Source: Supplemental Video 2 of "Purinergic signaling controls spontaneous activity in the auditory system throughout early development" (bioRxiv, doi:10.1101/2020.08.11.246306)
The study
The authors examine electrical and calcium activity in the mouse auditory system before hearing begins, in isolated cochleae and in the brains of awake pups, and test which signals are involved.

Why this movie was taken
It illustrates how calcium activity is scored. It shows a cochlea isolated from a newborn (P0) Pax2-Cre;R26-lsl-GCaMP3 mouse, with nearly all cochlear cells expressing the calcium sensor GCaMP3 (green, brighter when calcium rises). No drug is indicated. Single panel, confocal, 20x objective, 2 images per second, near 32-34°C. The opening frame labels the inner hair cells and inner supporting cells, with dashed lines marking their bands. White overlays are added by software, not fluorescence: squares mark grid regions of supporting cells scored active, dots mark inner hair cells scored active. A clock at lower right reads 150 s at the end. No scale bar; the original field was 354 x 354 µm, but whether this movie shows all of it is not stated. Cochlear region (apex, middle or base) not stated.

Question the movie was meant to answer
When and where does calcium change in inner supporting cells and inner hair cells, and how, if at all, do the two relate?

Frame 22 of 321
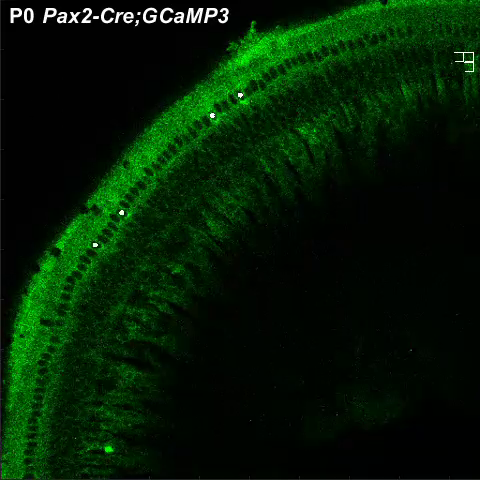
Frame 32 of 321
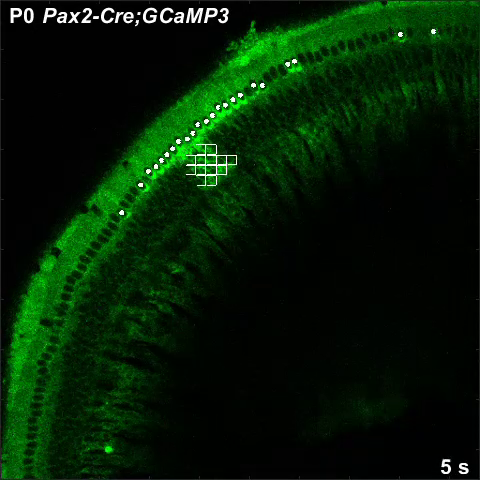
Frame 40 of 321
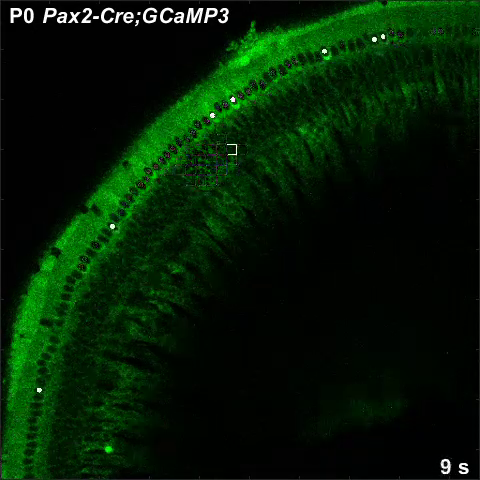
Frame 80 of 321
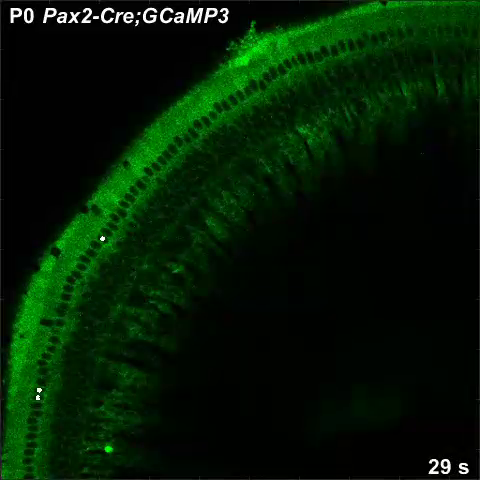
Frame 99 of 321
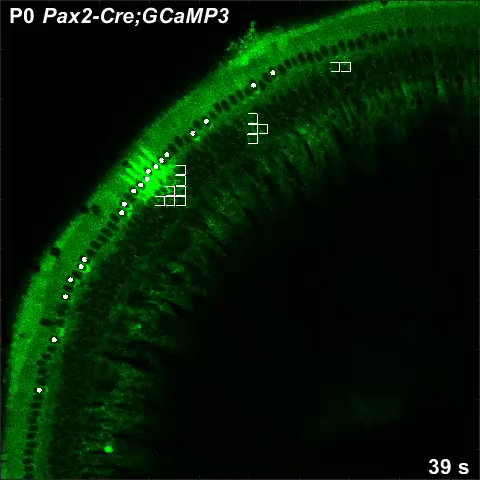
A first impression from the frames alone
Two event classes: those involving the hair-cell edge and spreading inward, and those confined to inner cells. Seen: in strong events the brightest early GCaMP3 lies against the row (99 s, with only one square; 39, 63, 135 and 140 s), while squares nearest the row switch off first and leave an inner arc or remnant (8-9, 86, 138 s). Foci at 12 s and 124-127 s light inner cells with little rise beside the row and almost no hair cells. Inference: events may start in cells touching the hair cells and move inward in some cases, and elsewhere in others. The origin, rather than size, could decide whether hair cells are recruited. Because hair cells are scored at or before the squares in several edge-first events, hair-cell output could even help ignite them, the reverse of the usual direction. Scoring excludes the brightest strip, so square order alone cannot decide this.

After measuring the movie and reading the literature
Deep supporting-cell calcium events often spare hair cells
In one newborn mouse cochlea, supporting-cell calcium events began at many distances from the hair-cell row, and most that never lit the strip touching the hair cells (8 of 11) were followed by at most one newly active hair cell opposite.

Before hearing begins, supporting cells beside the inner hair cells produce calcium events that can make hair cells fire. The first reader proposed two kinds, one starting at the hair-cell edge and moving inward, the other confined to inner cells, and suggested that origin decides recruitment or that hair cells start some events. None of the movies opened tests cause, and the edge strip may include hair-cell or phalangeal calcium, so edge reach and recruitment are partly the same signal.

I straightened one cochlea along the hair-cell row and measured 24 events by distance from it. Both extremes are real. Eleven events did not reach the edge strip; 8 of these were followed by at most one newly scored hair cell opposite, and the others by 2, 4 and 6. Three events clearly start at the edge (frames 97, 163, 219). But the edge led the middle band in only 3 of 14 comparable events, tied in 8 and lagged in 3. Origins run from about 6 to 49 pixels, with no good evidence for two classes (BIC gap 2.7). The lingering inner remnant is not proof of inward travel, since an event that began deep also faded first at the edge.

Of 13 events reaching the edge, 12 recruited at least three opposite hair cells. Recruitment correlates with edge area (0.83), event area (0.75) and origin (-0.65), all entangled. Arithmetic on these coefficients favours edge over size (partial about 0.54 v 0.10), but a cruder count within 60 pixels did not: edge given area was 0.28 (p=0.19), and area given origin 0.47 (p=0.02). Individual exceptions exist: one event barely reaching the edge recruited six, one edge event recruited one, and one deep-starting event spread and recruited seven.

Hair-cell ignition finds no support: scoring before onset was not above chance (p=0.73, 21 events pooled), although the few edge-first events were not tested alone.

Video 3, the same cochlea at other moments, has 9 of 22 detections without an edge rise, but edge-first did not repeat there (2 of 13, both with the row already lit). Video 4 was not measured radially. The paper's maps in Figs 5C, 6A and 6D show both patterns without comment. Live-mouse work already reports that only about 31% of waves arising within 35 µm reach and synchronise hair cells. What is left is a modest, unsettled question: whether edge contact predicts recruitment better than size at P0.

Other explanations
1. Event size is the main factor (about 25%). For: rho 0.75 with area, area given origin 0.47 (p=0.02) on the cruder count, and the paper's linear ROI-IHC plot. Against: an 895-px deep event recruited 0 while 659-, 959- and 961-px edge events recruited 7, 7 and 5. The 895-px event lies in degraded frames; another non-reaching event of 983 px recruited 6. Not settled.

2. Edge reach is a readout of IHC/phalangeal calcium rather than of supporting cells (about 40% contribution, compatible with either view). For: the strip lights over hundreds of pixels beyond the foci. Needed test: cell-type-restricted sensor; cannot be run here.

3. Hair cells ignite edge-first events (about 4%). For: dots precede squares in some events, expected because the grid leaves the strip beside the row unscored. Against: pre-onset IHC scoring within 15 px was 0.050 v 0.088 by circular shift (p=0.73; 21 events pooled). The test was not run on edge-first events alone (only 3 to 7), so it has little power for them. Blocking IHC firing was not done in these movies; MRS2500 blocks the supporting cells' own response and is no test.

4. Two true classes (about 8%). BIC difference 2.7 against, weak.

5. Saturation, brightness or compression creates the order in marginal events (about 15%); unlikely at frames 97, 163 and 219, where the first patch is visible.

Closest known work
Nearest: PMC11695946 (opened, passages read). In vivo pre-hearing cochlea: most waves lie within 15 µm of IHCs; about 31% of those originating within 35 µm reach and synchronise IHCs; of those reaching the IHC area about 52% coordinate them. Same: distance measured, many waves fail to recruit. Differs: in vivo, older pups, centroid at maximal expansion. Left as new: only the P0 ex vivo per-event onset order and a tentative edge-v-size comparison, in one cochlea.

PMC13402436 (opened, passages read): P4-7 rat, confirmed in mouse; 'hotspot' waves almost all in the zone next to IHCs at P4-5. Differs: age, and the main subject is a stripe-like flash.

PMC6262317 (opened, passages read): IHC-supporting-cell synchrony falls with distance at P6-7, little at P1-3; removing inner phalangeal cells lowers synchrony. The weak distance effect at P1-3 does not favour my reading.

PMC8871368 (opened, passages read): TMEM16A amplifies local transients into waves; no radial comparison found.

PMC7015667 (opened, passages read): P2RY1-driven K+ efflux from supporting cells excites IHCs, opposite to hair-cell ignition.

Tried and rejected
- Square order as direction: the grid leaves the strip beside the row unscored.
- Edge-first switch-off as inward spread: also in the deep-starting event.
- Two-class mixture: not preferred, but BIC gap only 2.7.
- IHC activity before onset: not above chance, pooled over 21 events.
- Peak dots within 60 px: contaminated by neighbouring events, so I preferred new IHCs within 30 px; its results, which favour size, are reported.
- MRS2500 as a test of ignition: uninformative.
- Video 3 as an independent cochlea: same field; edge-first did not repeat there.
- Not run: pre-onset IHC test on edge-first events only; radial analysis of Video 4; partial correlations on the 20-event set.

